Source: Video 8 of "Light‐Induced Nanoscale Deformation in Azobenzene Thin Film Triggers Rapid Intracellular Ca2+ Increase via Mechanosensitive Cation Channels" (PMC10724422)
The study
The authors grow MDCK II dog kidney epithelial cells for 6 days on a fibronectin-coated, light-responsive azobenzene film (DR1-glass, about 250 nm thick). Scanning a 488 nm laser over chosen regions makes the film move beneath the cells. They image calcium and test which molecules take part in sensing this movement.

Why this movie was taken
It is one of a set comparing untreated and altered cells. The supplement lists Video 8 as Piezo1 knockout clone C3 (Piezo1 is a mechanosensitive ion channel); the main text instead cites Video 8 for cells treated with DECMA1 (5 µg/ml), an E-cadherin-blocking antibody. The frames do not settle which. Cells express the calcium sensor jRCaMP1b (shown in grey, brighter when calcium rises). Single confocal panel, about 1.23 s per frame, 0 to 159.90 s. By the methods, 10 baseline frames come before stimulation of 15 rectangles, each 1.4 × 80 µm (one pass, 346 µW/µm²). Scale bar 20 µm.

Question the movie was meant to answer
In these altered cells, does calcium change when the film under them is stimulated, and if so, when, where and by how much?

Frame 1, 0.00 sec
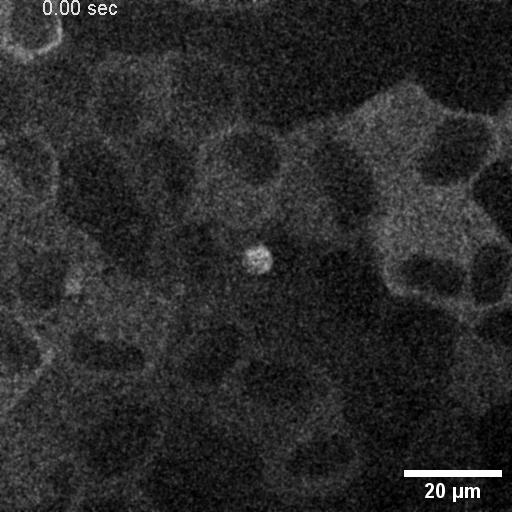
This is a packed MDCK II kidney epithelium at rest, before the film beneath it is moved. Such cells grip fibronectin through integrins at their base and pull on one another through E-cadherin junctions tied to actomyosin. They keep cytosolic calcium near 100 nM with pumps, against millimolar calcium outside and large ER stores, so even brief channel opening can raise it sharply. In other work, membrane tension opens Piezo1, and the entering calcium can be amplified by store release or passed to neighbours through gap junctions or released ATP. The experiment asks whether a local shift of the substrate still triggers calcium when one part of this machinery is disabled: Piezo1 by knockout, or E-cadherin adhesion by DECMA1; the frame cannot tell which.

The jRCaMP1b signal is low and diffuse in most cells, consistent with resting calcium. The sensor fills the cytoplasm and is largely excluded from nuclei, which show as dark ovals. A few cells, notably a group on the right, are brighter throughout, but one frame cannot separate higher sensor expression from higher calcium, so each cell must be judged against its own baseline. The compact sphere near the centre, about 6 µm wide, is too small for a whole cell and is possibly a dying-cell fragment or a sensor-filled bleb.

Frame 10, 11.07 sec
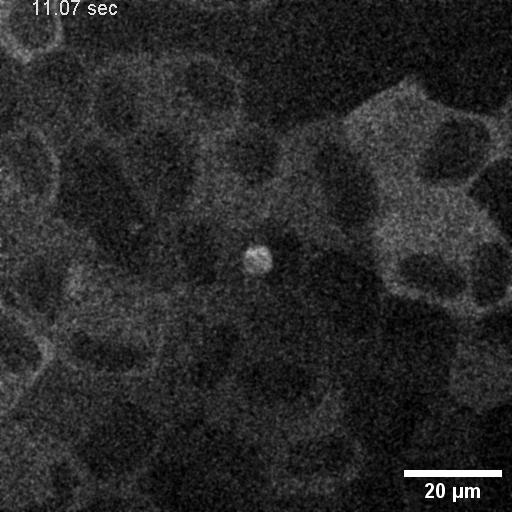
The epithelium holds its resting calcium: no cell shows a rise lasting beyond the frame-to-frame flicker, and no wave passes between neighbours. By the methods' schedule, this is the tenth and last baseline frame, so the quiet interval gives each cell its own reference before the film moves. Pumps and leaks are probably near balance, with no large spontaneous store release. A brief or very local calcium event could still be lost in the noise of these dim cells.

The brighter cells on the right stay bright and steady for 11 seconds. That argues against a transient caught mid-rise or mid-fall and favours higher sensor expression, although a sustained calcium elevation would look the same. The small central sphere is equally steady, so it shows no calcium event either. Nuclear rims in the upper-left cells sharpen and fade, most likely from slight focus changes and noise rather than calcium.

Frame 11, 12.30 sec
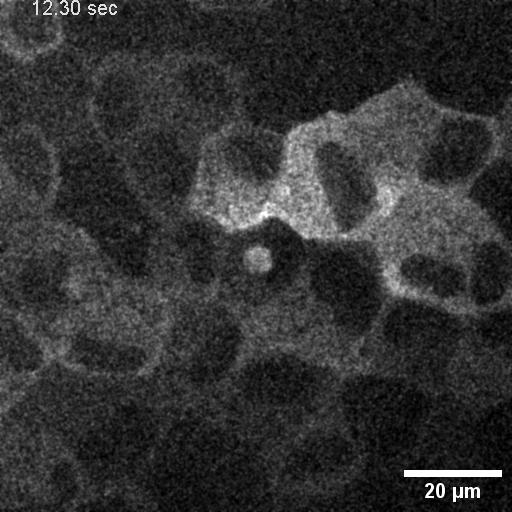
At least five cells raise cytosolic calcium within one frame, just when the methods place the film stimulus. In the upper centre, the right cell of a touching pair leads, at about 2.7 times its baseline jRCaMP1b signal throughout its cytoplasm. Its left partner is still mid-rise: signal has more than doubled along its lower side but is barely up at its upper edge, so calcium is spreading inside that cell. The large cell beneath the right partner has also more than doubled, although its dim baseline hides this. The already bright right-hand cells gain roughly a fifth, most at the lower one's lower-left rim, and cells on the left rise weakly.

The most likely sequence is that the moving film strained the basal membrane, opened a channel and triggered store release, though entry and release look alike here. If this is the Piezo1 knockout, another route must exist; in other cells TRPV4 is gated by deflection at the cell-substrate interface (PMC7848117). jRCaMP1b does not photoswitch in blue light (PMC4846379), and the small sphere and the lowest cells do not brighten, so neither a sensor artefact nor a field-wide focus shift explains the rise. Local laser heating or damage remains possible.

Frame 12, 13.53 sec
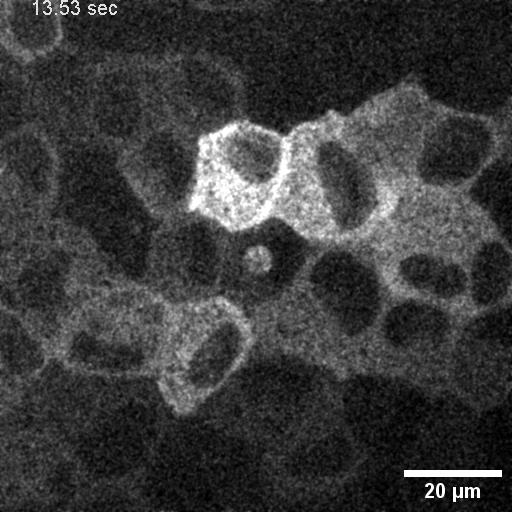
The calcium response is near its height and has reached more cells, in a connected patch rather than as a regular advancing front. The left cell of the pair has filled from its lower side to its whole cytoplasm and is the brightest in the field, about 3.5 times its baseline. Its right partner has also climbed a little further, to just over three times. Such acceleration within a second fits channel entry amplified by IP3-receptor release from the ER, though the sensor cannot separate these sources.

A cell below and to the left now doubles its signal across its cytoplasm, as does one beneath the lower right-hand cell; both lag the first responders by about a frame. The cell touching the pair's left side rises too, and both right-hand cells keep gaining. The sphere-bearing cell rises only slightly, but the large responding cell beneath the right partner connects the pair to the lower-left responder, so passage through gap junctions is not excluded. A slower direct response to the film or a diffusible signal such as ATP would look the same. The lowest cells in the sheet stay at baseline, so the response has a limited extent.

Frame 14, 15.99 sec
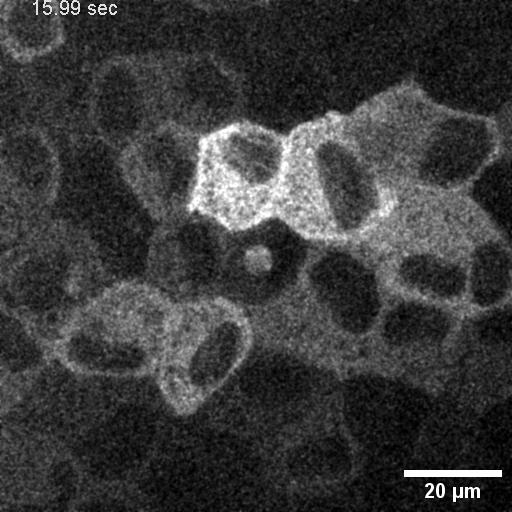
The calcium response has moved from recruitment to an early plateau shared by about nine cells. The left cell of the pair peaked near 13.5 s and has dimmed slightly, while its right partner crept up to its own peak near 14.8 s and holds. That convergence could mean exchange through gap junctions, but separate time courses would look the same. A peak within about two seconds fits a brief entry or store release, after which SERCA and plasma-membrane pumps probably start to regain control. The sensor adds little lag, since jRCaMP1b's half-decay is about 0.5 s in mouse cortex (PMC4846379).

The lower-left responder holds its peak, while its left neighbour keeps rising to about 1.7 times its baseline. This later rise could be a signal passed between these two touching cells or a slower direct response. The large cell beneath the right partner and the cell to its right hold at about 2.5 times their baselines. The right-hand cells reach about 1.5 times (lower) and 1.3 times (upper), so they are responders as well as bright expressers. No calcium wave has crossed into the lowest cells, which stay at rest.

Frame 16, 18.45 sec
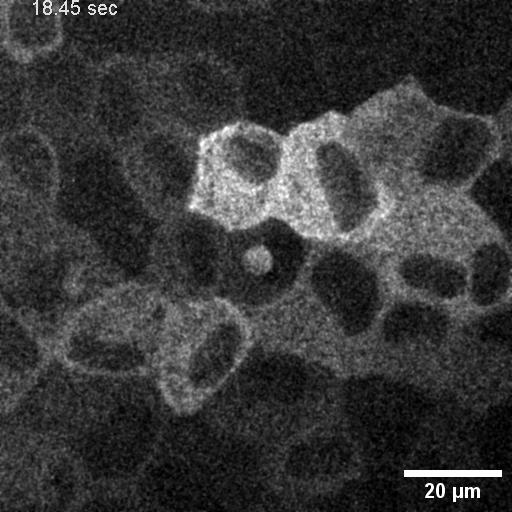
The left cell of the pair is now clearing calcium, while most other responders hold high and no new cell joins in. The left cell dims steadily throughout its cytoplasm; its right partner has barely moved from its peak by 18.45 s, so their jRCaMP1b levels are nearly equal. Sharing through gap junctions could help level them, but the right cell does not rise as the left one falls, so each cell clearing calcium at its own pace is the simpler reading. SERCA and plasma-membrane pumps are probably outpacing what remains of entry or store release in the left cell.

The two lower-left responders begin to fade, as does the cell touching the pair's left side. The large cell beneath the right partner and the bright right-hand cells stay near their peaks, still above their own baselines, so supply still matches removal there. The sphere-bearing cell and the lowest cells stay dark, so the response remains confined to one patch of the sheet rather than spreading as a self-renewing wave. Sensor differences between cells still prevent comparing their absolute calcium.

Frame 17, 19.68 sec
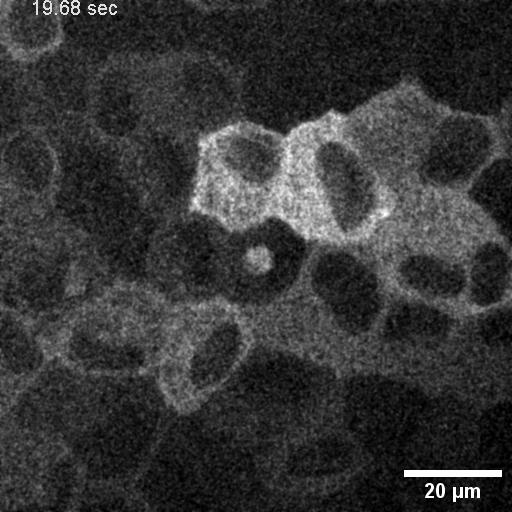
The responding cells keep clearing calcium at their own rates, and recruitment has not resumed. The left cell of the pair dims further across its cytoplasm and now sits below its right partner, which barely changes. The two levels have crossed rather than settled together, which further weakens the idea that gap junctions are evening them out, although unequal sensor content means equal brightness need not mean equal calcium. The left cell, which surged highest, probably had a larger but shorter entry or store release, whereas its partner may still be receiving calcium or extruding it more slowly. The large cell beneath the partner behaves like the partner and stays near its plateau.

The two lower-left responders also fade, and the cell touching the pair's left side loses most of its remaining rise. The right-hand cells have begun a slow decline of their own but remain well above rest. The small sphere and the unresponsive lowest cells keep their signal, which argues against bleaching or a field-wide loss as the main cause, so active pumping remains the likelier explanation.

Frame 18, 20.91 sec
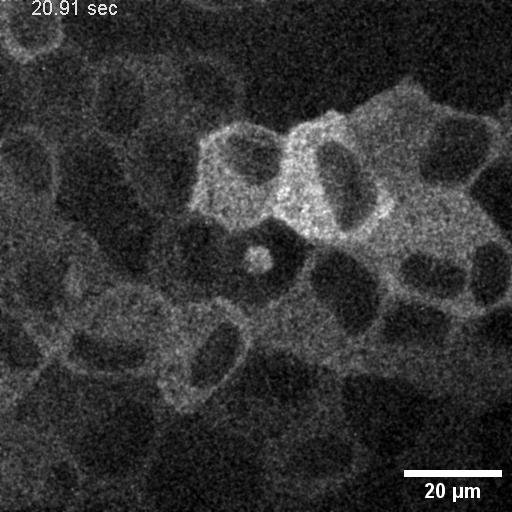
The left cell of the pair keeps clearing calcium quickly, while its right partner dims little, so the gap between them widens. The left cell's jRCaMP1b signal falls throughout its cytoplasm, with no dark front moving in from one edge, as expected if SERCA on the ER and pumps around the plasma membrane act across the whole cell. The signal still steps sharply at their shared border. The growing difference suggests that any gap-junction exchange of calcium is too weak to match the two time courses, although sensor content also sets part of that step.

The right cell, and the large cell beneath it, probably have lingering entry or IP3-driven release, or slower extrusion. The two lower-left responders fade further towards the level of their surroundings, and no new cell brightens. The bright right-hand cells decline only slowly and are still above their resting level. The sphere and the lowest cells keep their signal, so bleaching cannot explain the left cell's selective loss. About eight seconds after the first rise, the left cell has lost more than half of its gain.

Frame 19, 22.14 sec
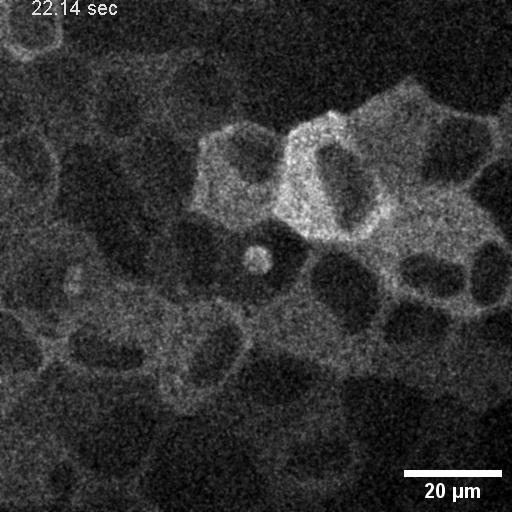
The left cell of the pair is still clearing calcium while its right partner holds a near-plateau, so the two neighbours are now in clearly different phases. The left cell's jRCaMP1b signal drops again throughout its cytoplasm, to about the level of the lower right-hand cell, which is itself slowly recovering; the right partner dims little, if at all. Because both cells carry the same sensor, the left cell's fall shows that slow sensor decay alone cannot explain its partner's persistence. The right cell probably still has calcium entering or leaving its stores nearly as fast as pumps remove it, although a sensor close to saturation would also hide an early decline.

The lower-left responder has lost about half of its rise but is still above its own baseline, and its left neighbour keeps only a small part of its rise. The large cell beneath the right partner also remains high, so long calcium signals are not unique to the partner. No new cell joins, and the sphere-bearing cell beneath the pair stays dark, so the right cell's prolonged calcium is not visibly spreading to it.

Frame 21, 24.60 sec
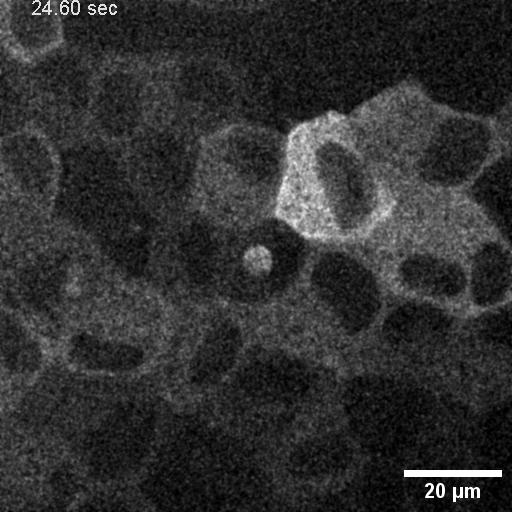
The left cell of the pair has nearly finished its calcium transient, while its right partner stays on its plateau. The left cell's jRCaMP1b signal falls in two further steps across its whole cytoplasm, to about a tenth of its peak rise, some 11 seconds after its peak. Its entry or store release has therefore probably stopped, leaving SERCA and plasma-membrane pumps to restore resting calcium. That recovery argues against a lasting membrane tear from the laser in this cell.

The right partner barely dims, so sustained entry, continuing release, slow extrusion or a near-saturated sensor remains possible; local damage to this cell is not excluded. The step at their shared border is now steep, yet the left cell keeps falling, so little calcium leaks across. Gap junctions may be sparse or closed: in other MDCK monolayers, dye injected into one cell stained only about two cells on average (PMC8230150). The lower-left responders are close to their baselines but not yet there. The large cell beneath the right partner and the lower right-hand cell are also still above rest, declining slowly. No new cell responds.

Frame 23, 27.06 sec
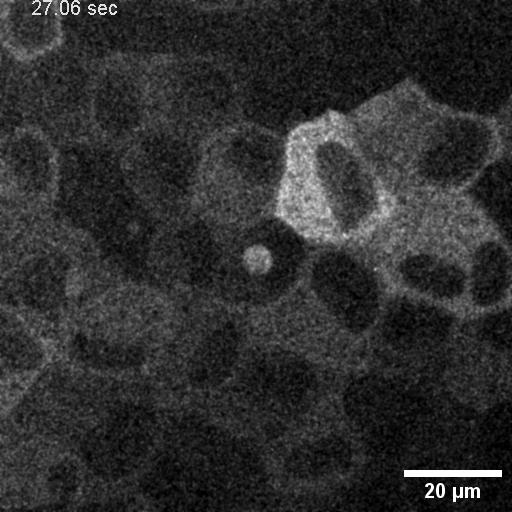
The left cell of the pair is completing its calcium recovery, and its right partner has begun a shallow decline of its own. The left cell's jRCaMP1b signal falls a little further throughout its cytoplasm, but by less than in earlier intervals, so it stands only slightly above its own baseline. A slowing fall fits pumps such as SERCA and PMCA clearing less calcium as its concentration nears rest; the sensor itself, with a half-decay of about half a second in other work (PMC4846379), adds little to this tail.

The right partner dims slightly across its whole cytoplasm while staying the brightest of the large cells, so extrusion has probably begun to outpace any remaining entry or store release. The large cell beneath it declines a little faster in proportion, and the right-hand cells also ease further towards rest. Cells that never responded keep their signal, so these parallel losses are more likely calcium recovery than a focus shift. The right partner still shows no collapse or visible loss of sensor, which gives no support to a large membrane tear. No new cell responds.

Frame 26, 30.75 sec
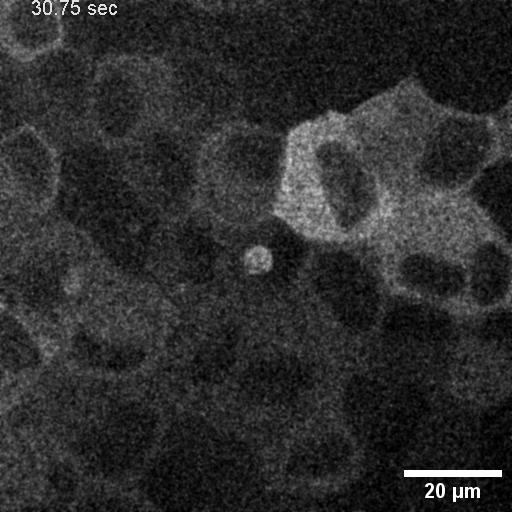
The right cell of the pair is now in clear calcium recovery, about 13 to 14 seconds after its left partner started to fall. Its jRCaMP1b signal steps down in each frame and throughout its cytoplasm, so it now stands out less from the right-hand cells it touches. Those cells hold nearly steady over these few seconds, so the loss is not a change of the whole region; the large cell beneath the pair, another long responder, falls alongside it. SERCA and PMCA have probably overtaken a fading entry or store release, although the sensor leaving saturation would also look like a delayed fall.

The onset of recovery, with sensor and nucleus still in place, argues against a lasting membrane tear here too. The left cell is back within a few percent of its own baseline and does not rise as its partner falls, so calcium is not visibly passing back into it. No new cell responds.

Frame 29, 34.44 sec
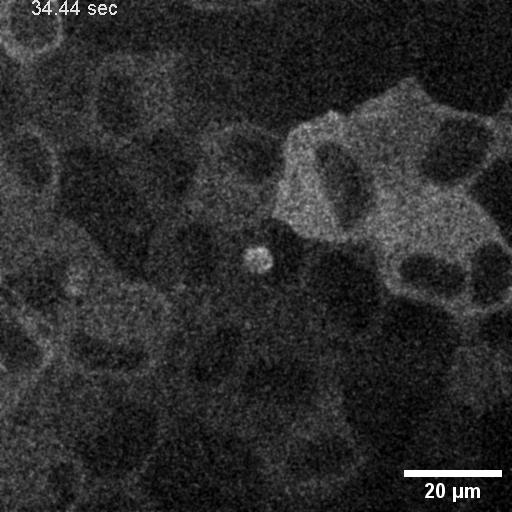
The right cell of the pair keeps clearing calcium and is approaching the level of the right-hand cells it touches. Its jRCaMP1b signal falls steadily, frame by frame, on both sides of its nucleus and with no front crossing the cell. SERCA and PMCA have therefore probably gained the upper hand over residual entry or store release throughout the cytoplasm. The large cell beneath it has nearly returned to its baseline.

The lower right-hand cell briefly raises calcium again: its signal climbs about a tenth at 32 to 33 s, across its cytoplasm, and is back by 34.44 s. Its upper neighbour does not follow, so a focus shift is unlikely; a short store release is probable. It shows that this cell was not a passive bright bystander.

Roughly 13 to 14 seconds separate the onset of the two partners' declines, although both responded in the same frame. What differs is thus how calcium is sustained or removed, more than when the stimulus was sensed; unequal strain, channel number or store content could each cause this. The left cell shows no second rise.

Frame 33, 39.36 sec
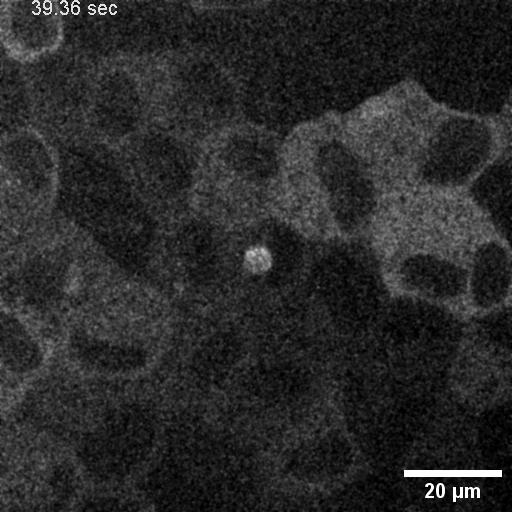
The right cell of the pair is now well into its calcium recovery, having fallen from the brightest of the large cells to slightly below the right-hand cells it touches. Its jRCaMP1b signal drops in successive steps on both sides of its nucleus. This favours SERCA and PMCA clearing calcium throughout the cytoplasm after entry or store release has largely ended. The cell has not finished: it remains clearly above its own baseline, as its left partner no longer does.

The right cell not only starts its fall later but also falls more slowly. The left cell needed about ten seconds to drop from nine tenths to one tenth of its rise, and the right cell has already taken longer than that. A longer calcium supply that tapers off, or weaker extrusion, would both fit; saturation of the sensor could add to the delay but not to the slow final fall. The large cell beneath the right partner is back at rest. The lower right-hand cell keeps recovering, while the upper one lifts slightly, too little to call a new response yet. The small sphere is unchanged.

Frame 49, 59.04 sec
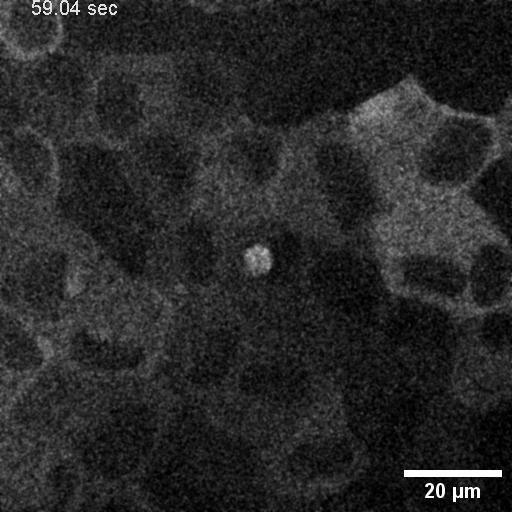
The right cell of the pair has completed its calcium transient, returning to its left partner's resting level: nine tenths of its rise is gone by about 43 s, some 30 seconds after the stimulus, with a faint tail until about 53 s. Its jRCaMP1b signal falls throughout the cytoplasm and then tails off, as expected when SERCA and PMCA slow as calcium nears rest. From nine tenths to one tenth of its rise took about 20 seconds, twice as long as in its partner, so slower extrusion or a tapering supply is likely. Because the partners now look nearly equal, the steep step at their border earlier mainly reflected calcium rather than sensor content.

The upper right-hand cell probably raises calcium a second time. Its signal lifts by about a tenth near 39 to 45 s and again from 55 s, when a patch at its upper edge jumps by about a fifth within one frame while the middle of the cell also brightens. The lower right-hand cell does not follow, which favours a local release or entry site over focus drift; a change in thickness at that edge is not excluded. No neighbour joins, so nothing spreads.

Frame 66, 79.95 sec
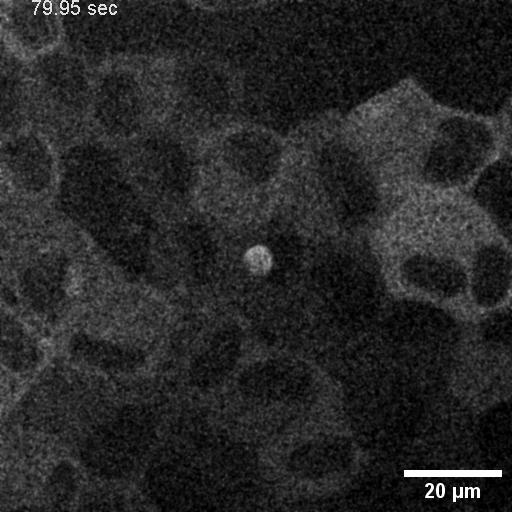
Most of the epithelium stays at calcium rest: about 68 s after the stimulus, neither cell of the responding pair nor the lower-left responders show a second rise. The pair's two jRCaMP1b levels remain close to each other and change no more than the flicker between frames. SERCA and PMCA probably again balance the resting leak. Whether the stores have refilled, or the cells could respond again, cannot be told without another stimulus.

The upper right-hand cell now ends its second, smaller rise. The bright patch at its upper edge and the rest of its cytoplasm fade together over about 15 seconds and reach the cell's original level by about 74 s, while the cell below it holds, so their shared border shows more clearly. A shared decline of patch and cytoplasm fits calcium being pumped away after a local release or entry, more than a focus change, which should also have altered the touching cell. Both cells remain brighter than the recovered pair at the same resting state, which still favours higher sensor expression as the reason for their steady brightness.

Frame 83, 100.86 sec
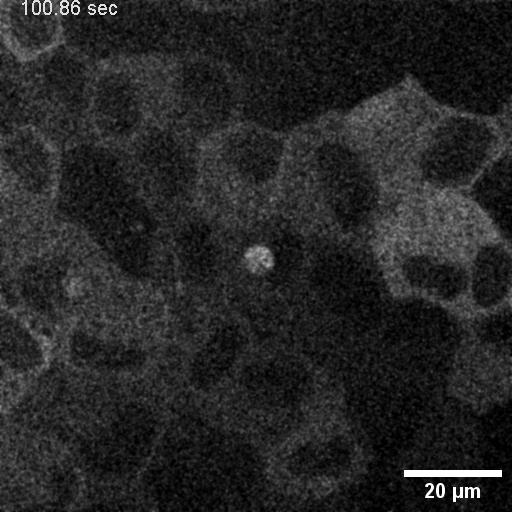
The epithelium as a whole stays at calcium rest, now almost 90 s after the stimulus, but single cells keep flickering. The responding pair and the lower-left responders hold near their low jRCaMP1b levels, with at most a slight lift in the left cell near 85 to 89 s. A cell just below the lower-left responders brightens along its upper rim for only a frame or two near 81 s, as a brief local calcium release would.

The upper right-hand cell raises its signal again at 90 to 91 s: the same patch at its upper edge brightens by about a third, the middle of its cytoplasm lifts more weakly, and both are back within about five seconds. Return to the same site suggests a preferred release or entry point, though a change in thickness there is not excluded. The lower right-hand cell rises slowly on its own, by about a tenth since 80 s, with a dip near 94 s. The two cells are out of step, so neither drives the other visibly. Similar asynchronous calcium transients occur in unstimulated MDCK sheets (PMC13244296), so these are probably spontaneous.

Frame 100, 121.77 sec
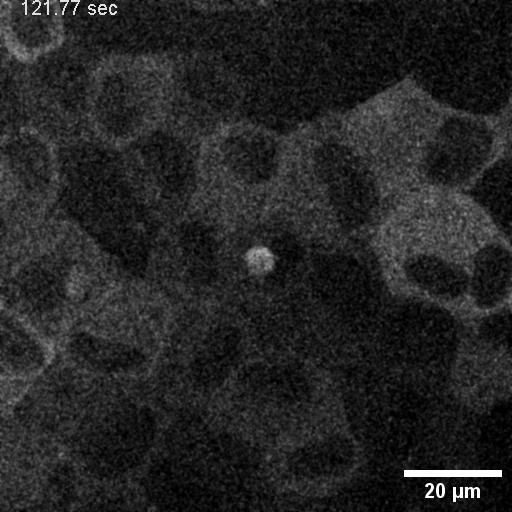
The responding pair and the lower-left responders remain near calcium rest, about 109 s after the stimulus, with no renewed response or wave. A delayed wave of ATP therefore looks unlikely within this time, while SERCA and plasma-membrane pumps probably keep balancing the resting leak.

One cell at the lower left, well below those responders, has a brief transient of its own: its jRCaMP1b signal rises by about two fifths within one frame at 110.7 s and is gone by about 115 s. The fast rise, quick decay and lack of spread fit a small spontaneous store release. The lower right-hand cell ends its slow rise, falling about a tenth between roughly 107 and 115 s, faster than the gradual bleaching of the sheet, so this too is probably calcium returning to rest. The upper right-hand cell and the small sphere dim only gradually, as mild bleaching would predict.

In another lower-left cell, a small bright patch stays beside the nucleus throughout. A calcium puff would normally fade within about a second, so locally accumulated sensor, perhaps in an organelle or a thicker part of the cell, is likelier.

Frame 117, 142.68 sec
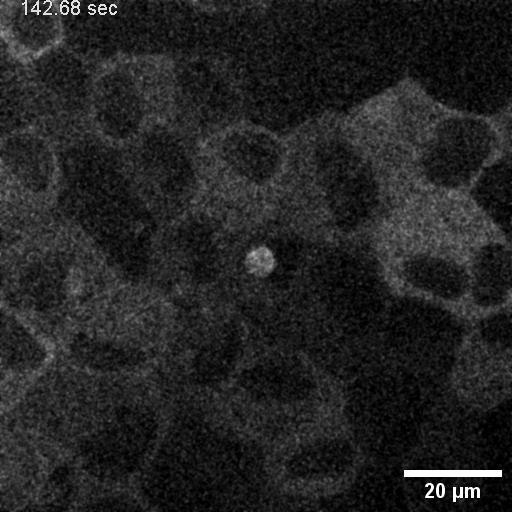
One cell in the upper left, outside the responding pair, has a small calcium transient of its own, nearly two minutes after the stimulus. Its jRCaMP1b signal begins to rise near 128 s in the rim of cytoplasm on one side of its nucleus, peaks there at about 132 s, and peaks on the opposite side of the nucleus about two seconds later; by 139 s it is back to baseline. Calcium therefore seems to spread through the cell from one side, as a release that recruits neighbouring ER sites would, yet it stops at the cell's borders, while adjacent cells hold steady. A focus shift could sharpen the nuclear rim, but would less easily brighten this one cell's cytoplasm in sequence.

The long delay and lack of spread favour a spontaneous event, perhaps an IP3-driven store release cleared by SERCA and plasma-membrane pumps, over a direct response to the film. A late effect of the stimulus cannot be excluded. At about a quarter to two fifths above baseline, it is much weaker than the pair's first response. The pair itself stays at rest, so this is not a renewed response of the sheet.

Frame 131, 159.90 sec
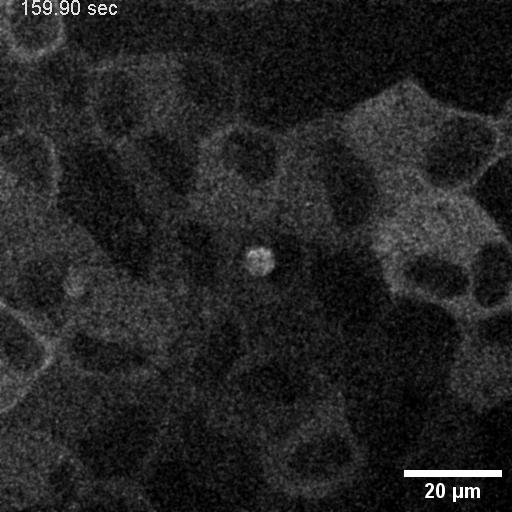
The epithelium ends the movie close to calcium rest, about 148 s after the stimulus. The responding pair and the lower-left responders stay low, and the upper-left cell that had the late transient does not rise again. The cytoplasm beside the persistent lower-left patch brightens by about a fifth near 150 s and recovers within a few seconds, one more isolated event. The patch itself is present before, during and after, so it is more likely locally held sensor than a calcium puff.

Overall, these altered cells can still raise calcium when the film is stimulated. About nine neighbouring cells respond within two to three frames, the pair most strongly and the bright right-hand cells least, while the lowest cells do not. Most recover within about 10 to 30 s, without a wave crossing the sheet. If Piezo1 is missing, another entry or release route must serve; if E-cadherin is blocked, basal integrin adhesion may suffice. The later small, uncoordinated events look spontaneous. Whether the response is weaker than normal needs the untreated cells, and heating or local damage remains uncontrolled here.

